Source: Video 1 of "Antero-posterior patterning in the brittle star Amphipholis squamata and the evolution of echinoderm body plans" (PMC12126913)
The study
The authors describe the development and juvenile anatomy of a small brooding brittle star, then map where conserved antero-posterior patterning genes are expressed in juveniles, to compare echinoderm body axes with those of bilateral animals.

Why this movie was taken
It is part of the basic description of development and shows how material was obtained. Fertilisation and development take place inside the adult's bursal sacs, in the central disk, so young are hard to observe directly. An adult (wild-collected stock, Friday Harbor) is dissected by hand under a stereoscope. By the paper's methods, this is done in a 1:1 mix of filtered sea water and 7.5% MgCl2; fine tweezers pinch the proximal part of the epidermis covering a bursa and pull outward, and young are gently separated from adult tissue. Single panel, colour, no stain or fluorescent marker; colours are natural. The adult appears to be seen from the oral side. No clock or scale bar is visible in the frames supplied; playback speed is not stated.

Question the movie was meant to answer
What do the bursal sacs contain when opened, and what do any extracted individuals look like?

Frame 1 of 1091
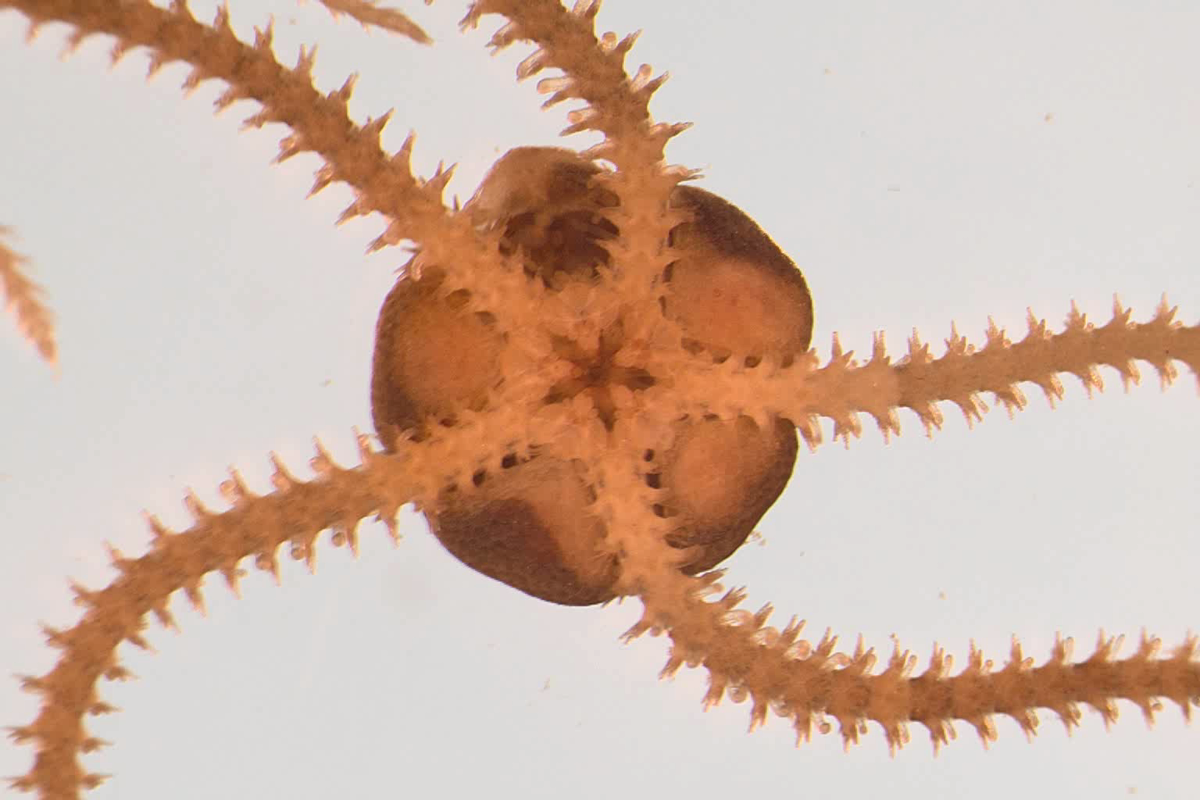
The animal is an adult *Amphipholis squamata* lying oral side up, with five jaws meeting around a star-shaped mouth and five spiny arms radiating from the disk. Between the arm bases, thin body wall covers the interradial disk, where the bursae lie: in brittle stars, these are typically ten in-pocketings, a pair flanking each arm, each opening by a slit along the arm base. Cilia normally draw sea water through them for gas exchange. In this hermaphroditic species they are also brood chambers; other work shows that embryos attach to the bursal wall, bypass a free-swimming feeding larva, and leave as crawling juveniles. Broods often mix stages, so opening the bursae tests what each holds and how far development has gone.

For now the brood, if present, is hidden. Four interradii look intact and bulge outward, with paler, orange domes bordered by darker tissue; these could be young pressing on the wall, but stomach or gonad could look similar. Dark gaps beside the arm bases may include parts of the bursal slits. The fifth interradius differs, with a dark hollow and a pale, raised rim, so its wall has probably already been opened or torn. No free young are recognisable yet. The magnesium chloride should be suppressing neuromuscular activity, though one frame cannot show that.

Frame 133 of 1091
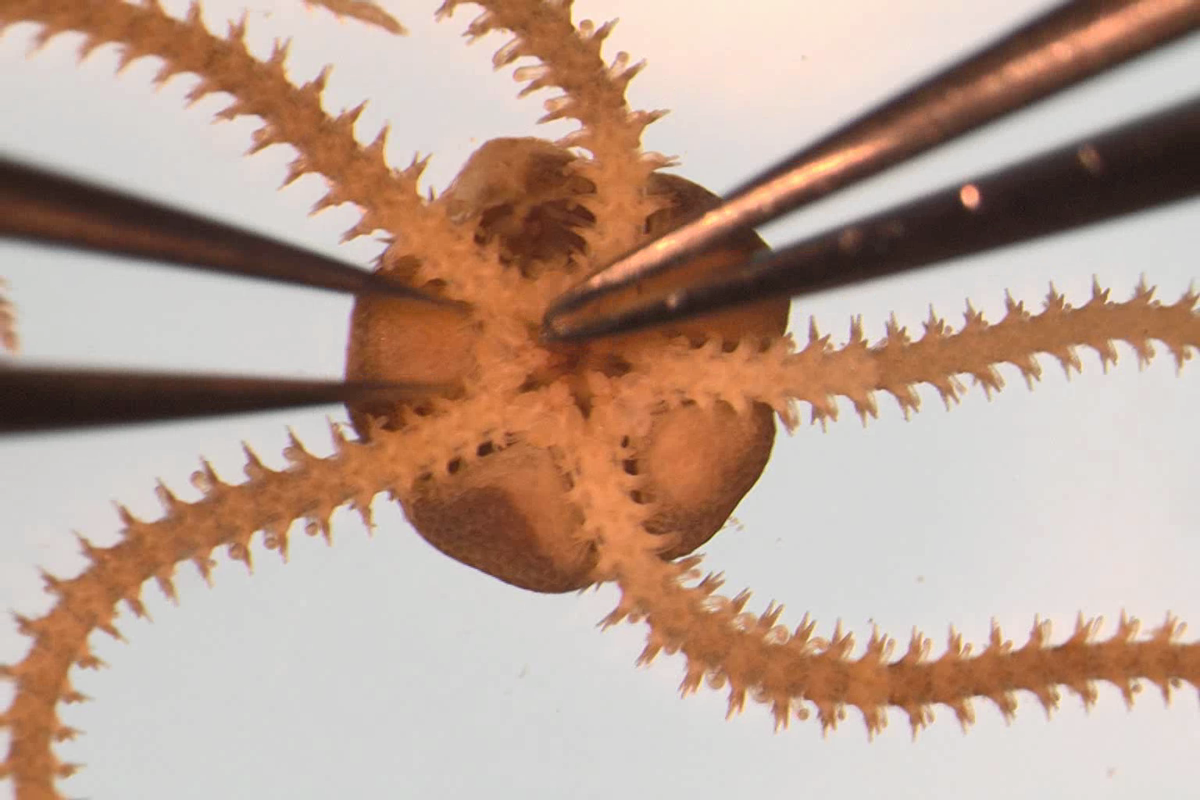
The adult stays passive as it is grasped: the arms keep their curves, none coils, pushes away or is shed, and the disk shifts only slightly, with the arms following as one body. This fits magnesium relaxation, since excess magnesium blocks the calcium entry that triggers transmitter release. In other brittle stars, rough handling can prompt arm autotomy, in which nerves trigger softening of collagenous ligaments; suppressing that probably helps keep this animal whole.

One pair of tweezers braces the jaw frame beside the mouth, where calcite ossicles interlock firmly. The other has opened across a neighbouring, still-intact interradius, its tips reaching the proximal wall near the two arm bases, where the bursal slits should lie. The wall there is thinner, with small overlapping scales in this family, so it should tear before the jaws do. It has not visibly torn yet, and no young have emerged, so the bulge's contents remain unknown.

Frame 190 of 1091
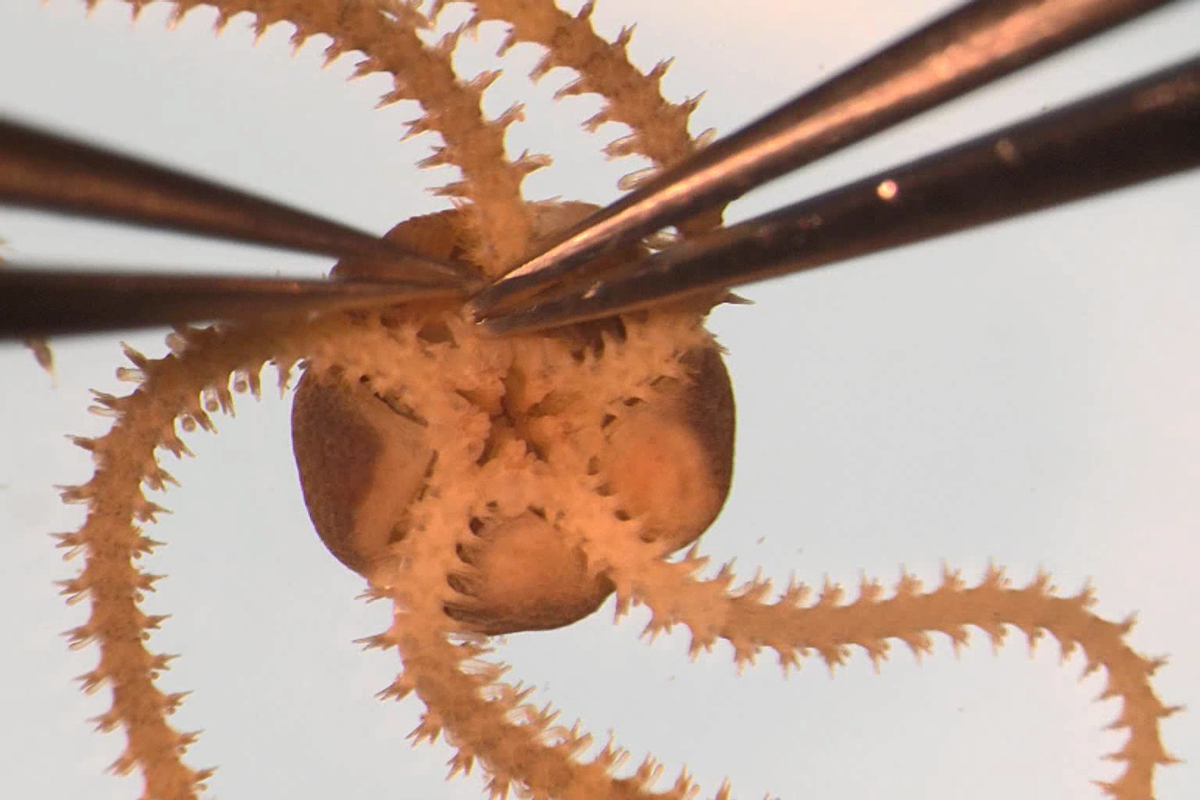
The body wall of the chosen interradius is now pinched, and it holds rather than tearing. The tweezers close slowly on its proximal edge; then, late in the interval, the pull swings the whole animal round by roughly half an arm spacing. Load is therefore passing from wall to ossicle-reinforced disk, probably through collagenous dermis and overlapping scales. Any small rip is hidden beneath the tips, and no young have emerged.

The arms sweep round with the disk and stay attached, with no obvious bracing or coiling. Their bending looks passive, again consistent with magnesium relaxation. Rounded translucent tips between the spines are probably tube feet, but they show no clear gripping response.

The turn exposes the interradius previously covered by the bracing tweezers, which also holds a rounded orange dome. In the other visible interradii, the domes and dark borders turn with the animal, so they are real tissue or contents rather than shadow. Brood, stomach and gonad remain possible.

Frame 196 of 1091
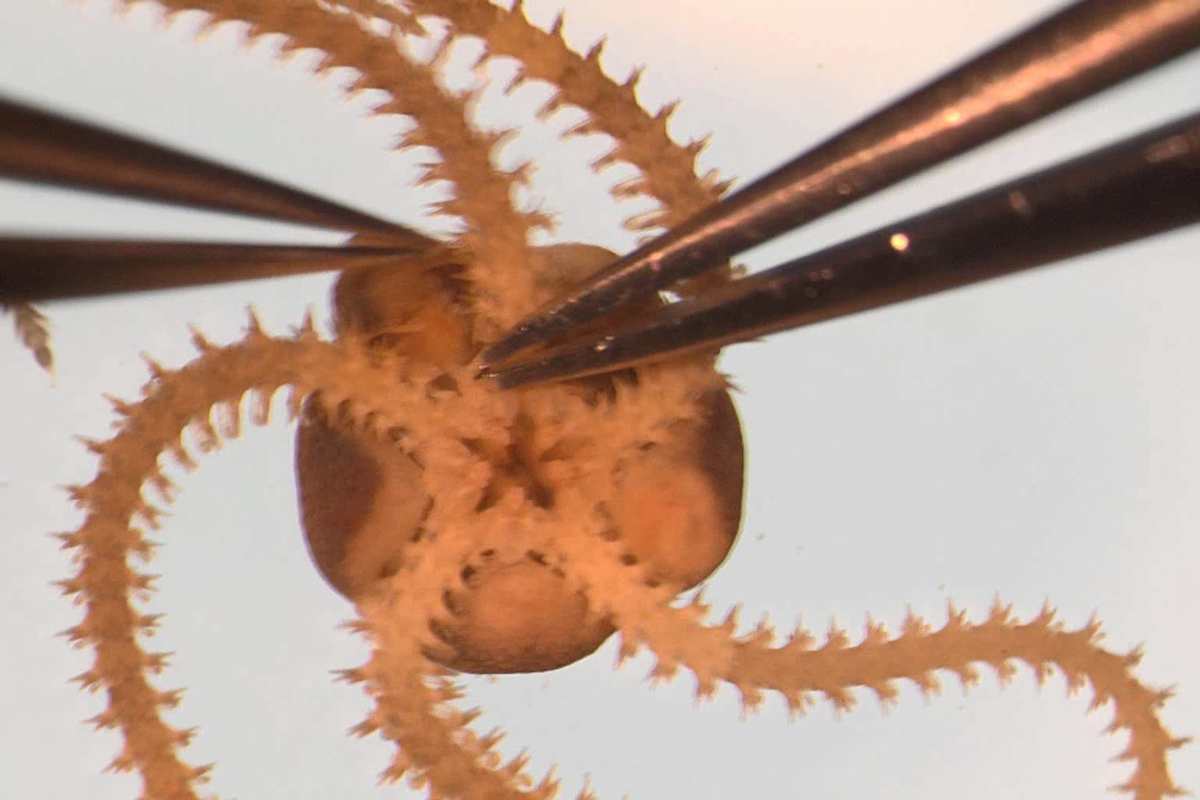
The body wall over the chosen interradius has probably now given way. The pulling tips move outward from its proximal edge while the braced jaw frame is drawn the other way, and a dark, uneven hollow with orange tissue inside comes into view beside the arm base. The gap widens over a few frames as the disk moves off without the tips. The load that had turned the whole animal is therefore no longer fully carried by that wall, probably because its collagen and thin scales tore near the bursal slit. The tips may instead have slipped and simply uncovered an existing opening, since the torn edge is not clear.

The exposed orange tissue could be bursal lining, stomach, gonad or part of a young animal; it has no recognisable arms or disk, and nothing has floated free. The neighbouring domes keep their shape, so any damage appears local. The adult's arms shift with the disk, without coiling or detaching, consistent with continued relaxation.

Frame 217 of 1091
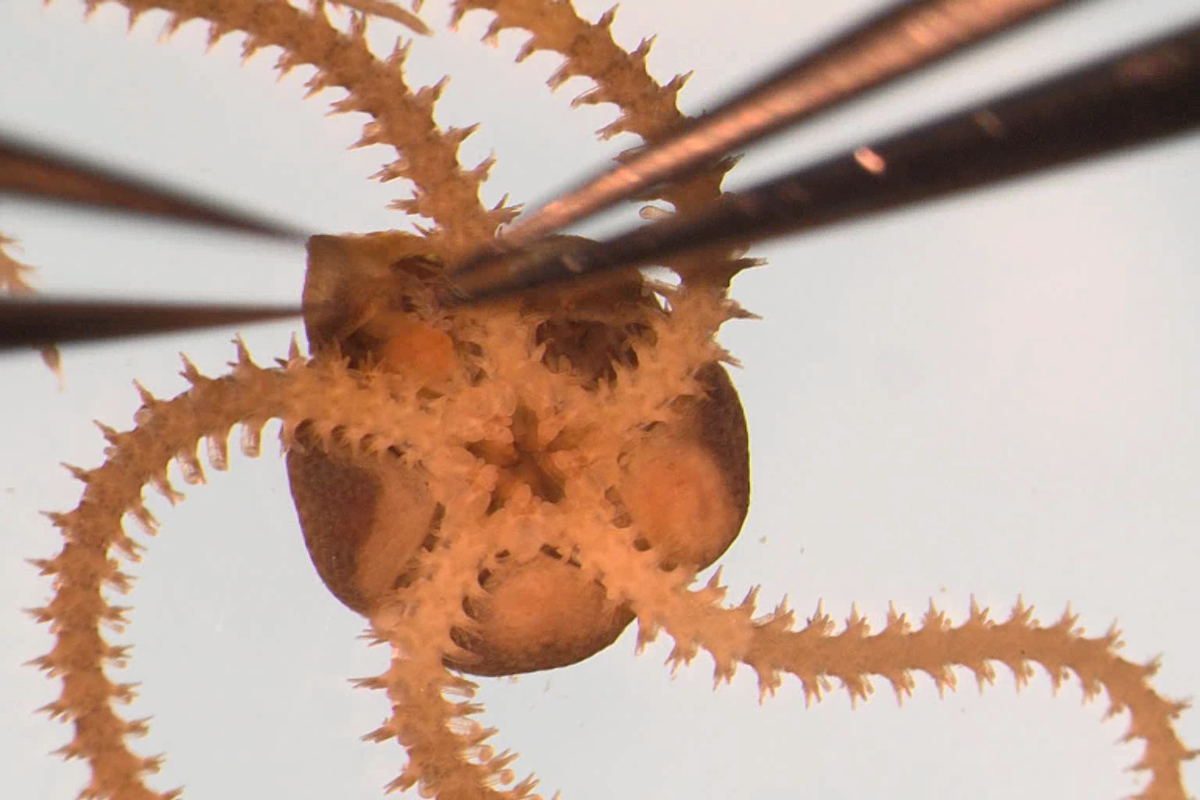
The body wall of this interradius has torn free at its proximal edge but still holds at the disk margin, so it peels outward as a hinged flap. The pull first draws the flap into a pointed corner; when the tips open late in the interval, that corner stays out instead of springing back. This makes the tear, rather than slipping tweezers, the better reading of the previous step. The poor recoil suggests that collagen and overlapping scales give the wall little elasticity, though the nearby tips may still be touching it.

Beneath the flap, a smooth, rounded orange mass now stands out in a darker cavity beside the arm base. It stays put when the wall is released, so it is probably attached or wedged. Paler, spiny tissue comes into view along its edge. This could be a young animal's arm lying in the bursa, which would make the mass its disk, but adult arm spines stand close by, so stomach or gonad remain possible. As the bracing tweezers shift, the adjacent, previously opened interradius reappears as a dark hollow with no recognisable young. Nothing has floated free, and the adult's arms remain passive.

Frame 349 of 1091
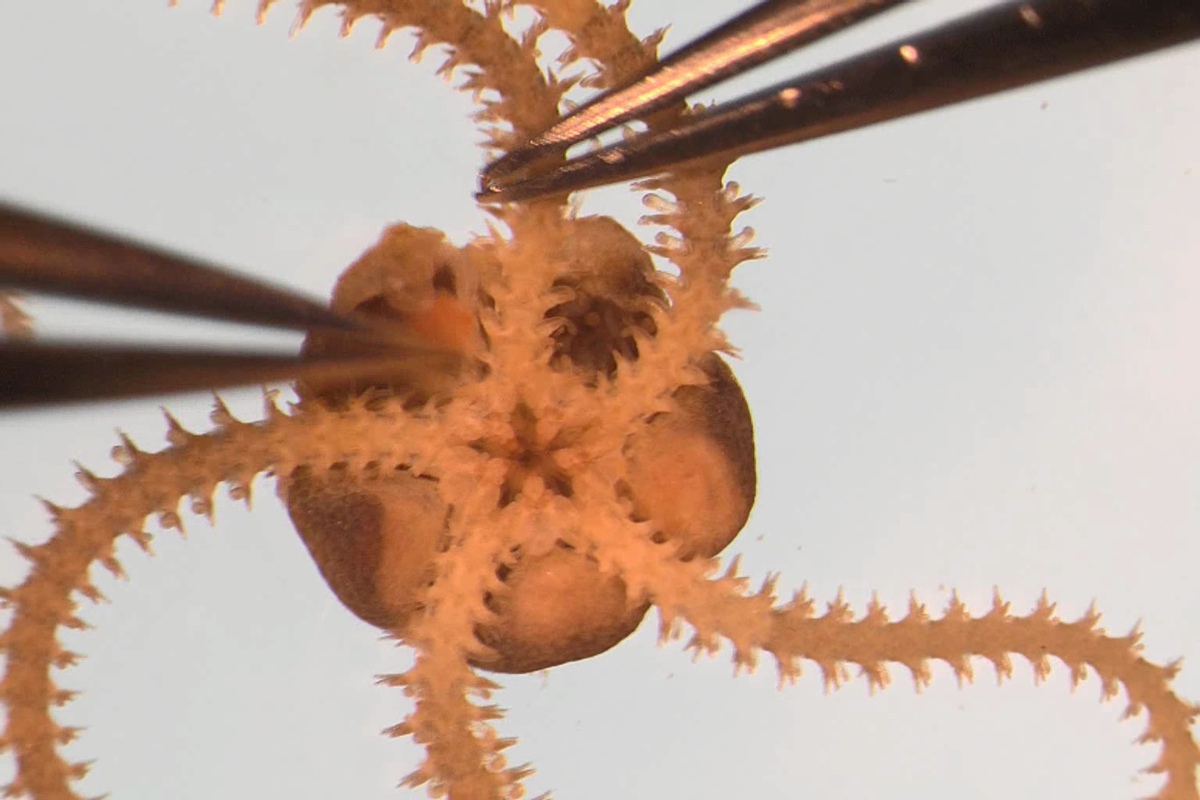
The opened bursa can now be seen to hold a brooded juvenile, still folded in place. A second, stronger pull draws the loosened body wall well beyond the disk margin as a pale, thin sheet still hinged distally. While the wall is held back, the round orange mass lies beside a pale, curled process with regular notches and fine spines along its edge. That is the form of a young arm, so the orange mass is probably the juvenile's disk, roughly a seventh of the adult's disk width, and stomach or gonad become unlikely. The arm is bent back against the disk, which would let a long-armed young animal fit into a small chamber.

Once released, the sheet collapses into a crumpled rim instead of staying extended, so my earlier inference of little elasticity was too strong: the wall is flexible and folds back, though it does not reseal the opening.

The juvenile keeps its place beside the arm base while the wall is stretched, so it is not simply carried by the flap. The other tweezers then reach into the cavity to it, and it shifts slightly or is partly hidden but does not come free. In this species embryos are attached to the bursal wall, but a folded animal could equally be wedged. The adult's arms remain attached, without obvious coiling.

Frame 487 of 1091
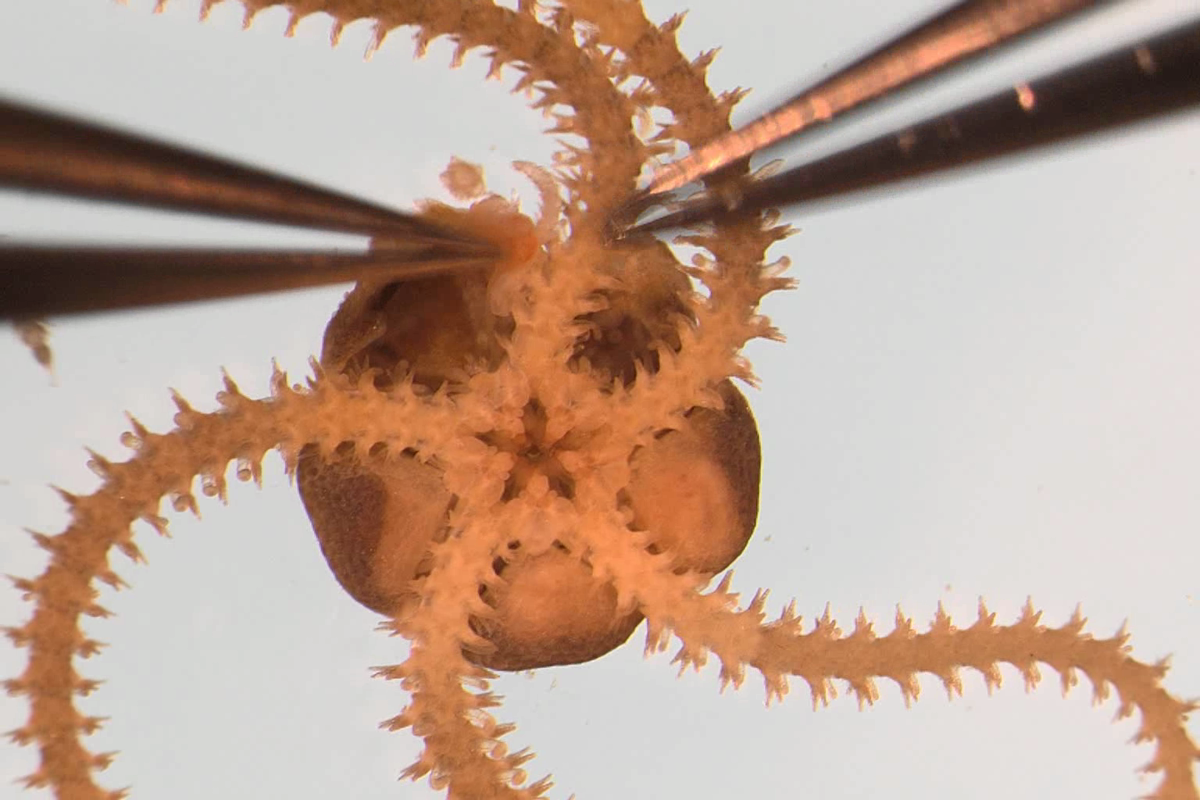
The bursa is now giving up its contents, and they are two young at different stages. Pushed from behind, the larger juvenile's orange disk slides gradually from beside the arm base toward the disk margin. Its pale arms unfold ahead of it: one slender, curved arm beside the adult's arm carries regular segments and fine spines, and others remain bent against the disk or trail into the cavity. All are far smaller and paler than adult arms, as expected with little skeleton and pigment, while the disk is perhaps coloured by yolk or gut.

A separate small body emerges at the same time, first overlapping the curved arm's tip and then lying clear of it just beyond the margin. It has short blunt points around a pale central ring, so it is very probably a younger, five-rayed sibling whose arms have barely begun to grow, the ring perhaps marking its mouth. Its star outline is hard to explain as torn bursal lining. In this species embryos and juveniles of various sizes can occur together in one adult [PMC11304335].

Behind them the cavity is a dark, lined hollow. The larger juvenile is still held at the margin, so any remaining attachment to the bursal wall cannot be judged. The adult's arms only shift with the disk, and the other three domes remain closed.

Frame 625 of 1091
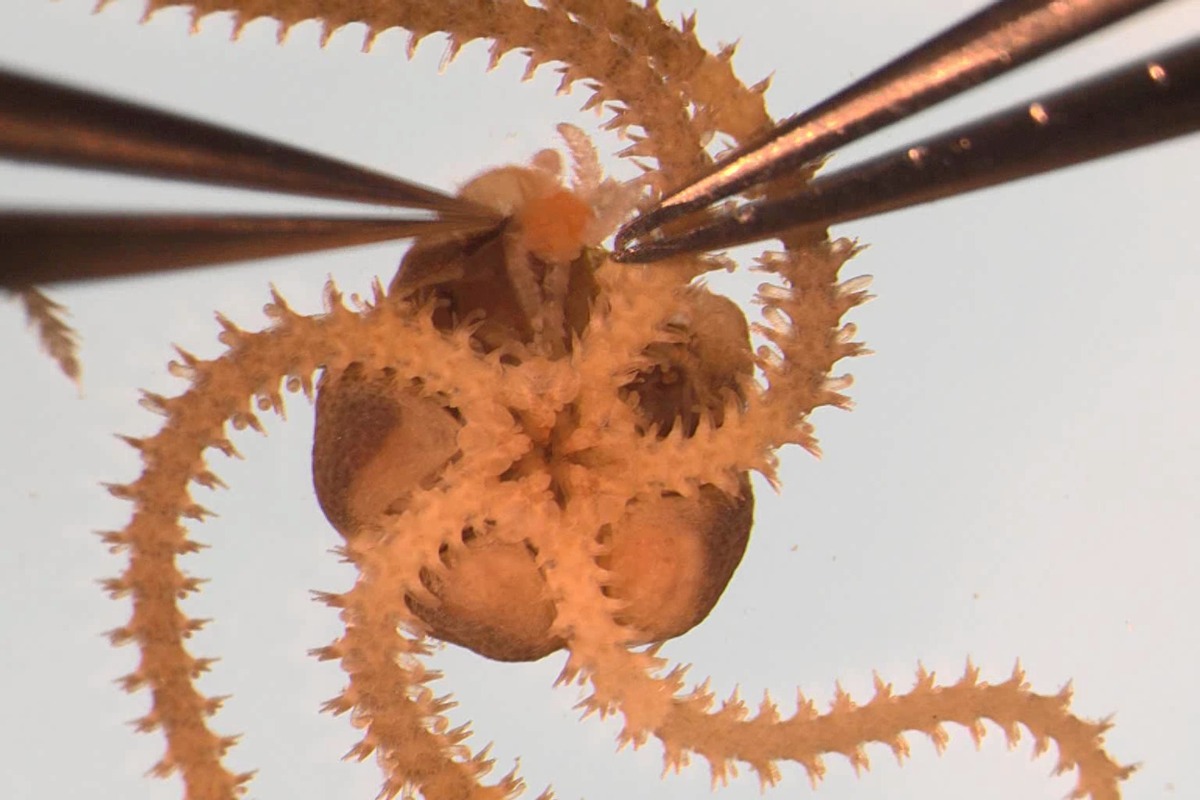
The larger juvenile is now largely out of the bursa, and its body plan is readable. A compact orange disk, about a sixth of the adult's width, carries several slender, pale arms, some reaching beyond the adult's margin and two trailing back into the opened cavity. At least one outer arm is regularly notched and edged with spines, as expected of serial segments; in brittle stars generally, arms lengthen by adding segments just behind the terminal plate. Seen on edge, the disk is a thin, flattened plate with a narrow orange-red band at its centre, so the colour lies inside the body, as yolk or gut contents would.

The juvenile comes out slowly, over repeated pushes and pulls, and reaches the disk margin late in the interval. One arm that had been curled against the adult's arm base is drawn out straight across it. The small, lobed younger sibling travels with the juvenile, lying first over a curved arm and then against the side of the notched one, so the two are probably tangled by spines.

The trailing arms could be caught in the bursa or simply following; an attachment to its wall is not visible. Such long arms folded into this space suggest an advanced brood stage. The adult remains passive, and its three other domes stay closed.

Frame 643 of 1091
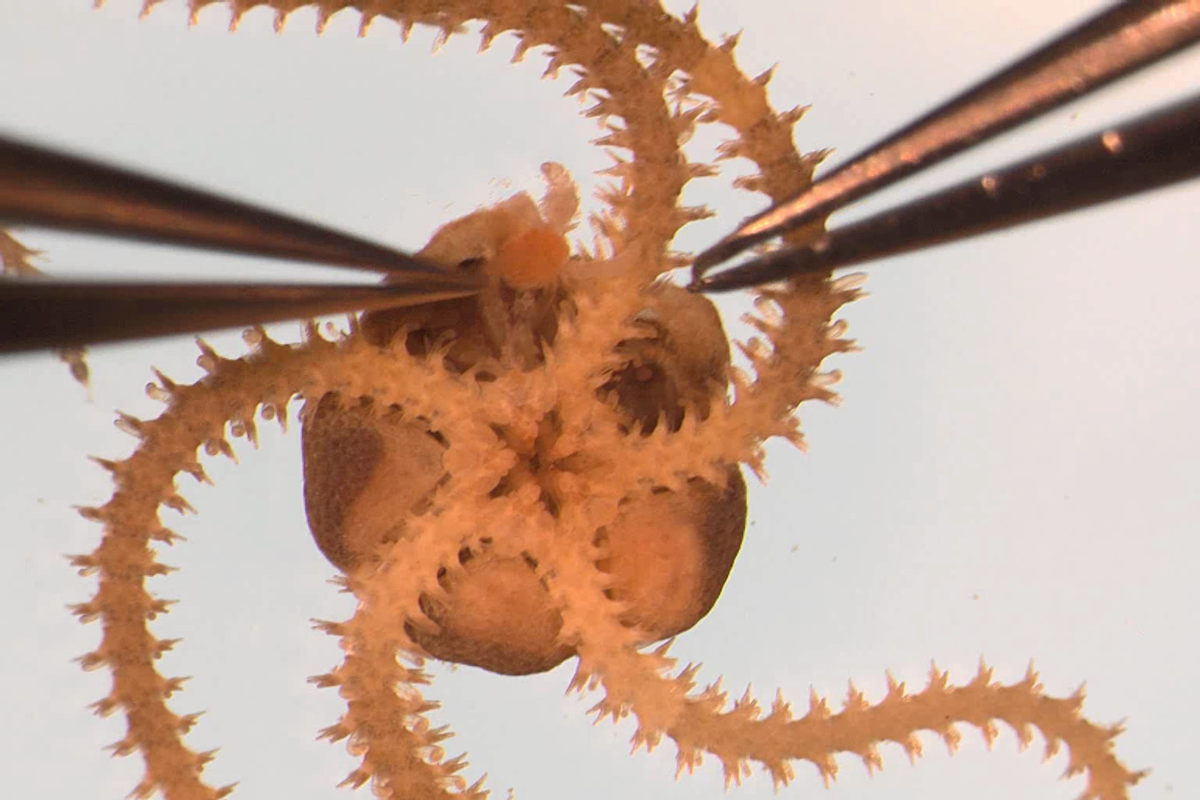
The juvenile stays lodged at the mouth of the opened bursa, so something still holds it there. The tweezers beside it first draw a pale young arm sideways across the adult's arm base. They then withdraw without the juvenile, whose small orange disk slips slightly back toward the adult's mouth. Its two trailing arms still run into the dark cavity. They could be hooked on the lining or on adult spines, or the juvenile may still be joined to the bursal wall as earlier brood stages are; no stalk is visible to decide between these. The other tweezers, still gripping the torn wall, may also be pinning it.

The stretched young arm neither breaks nor visibly detaches, so its joints and soft tissue already bear some load. The free curled arm keeps much the same bend, with no clear sign of active movement, so magnesium has probably relaxed the juvenile as well as the adult. The three closed domes are unchanged.

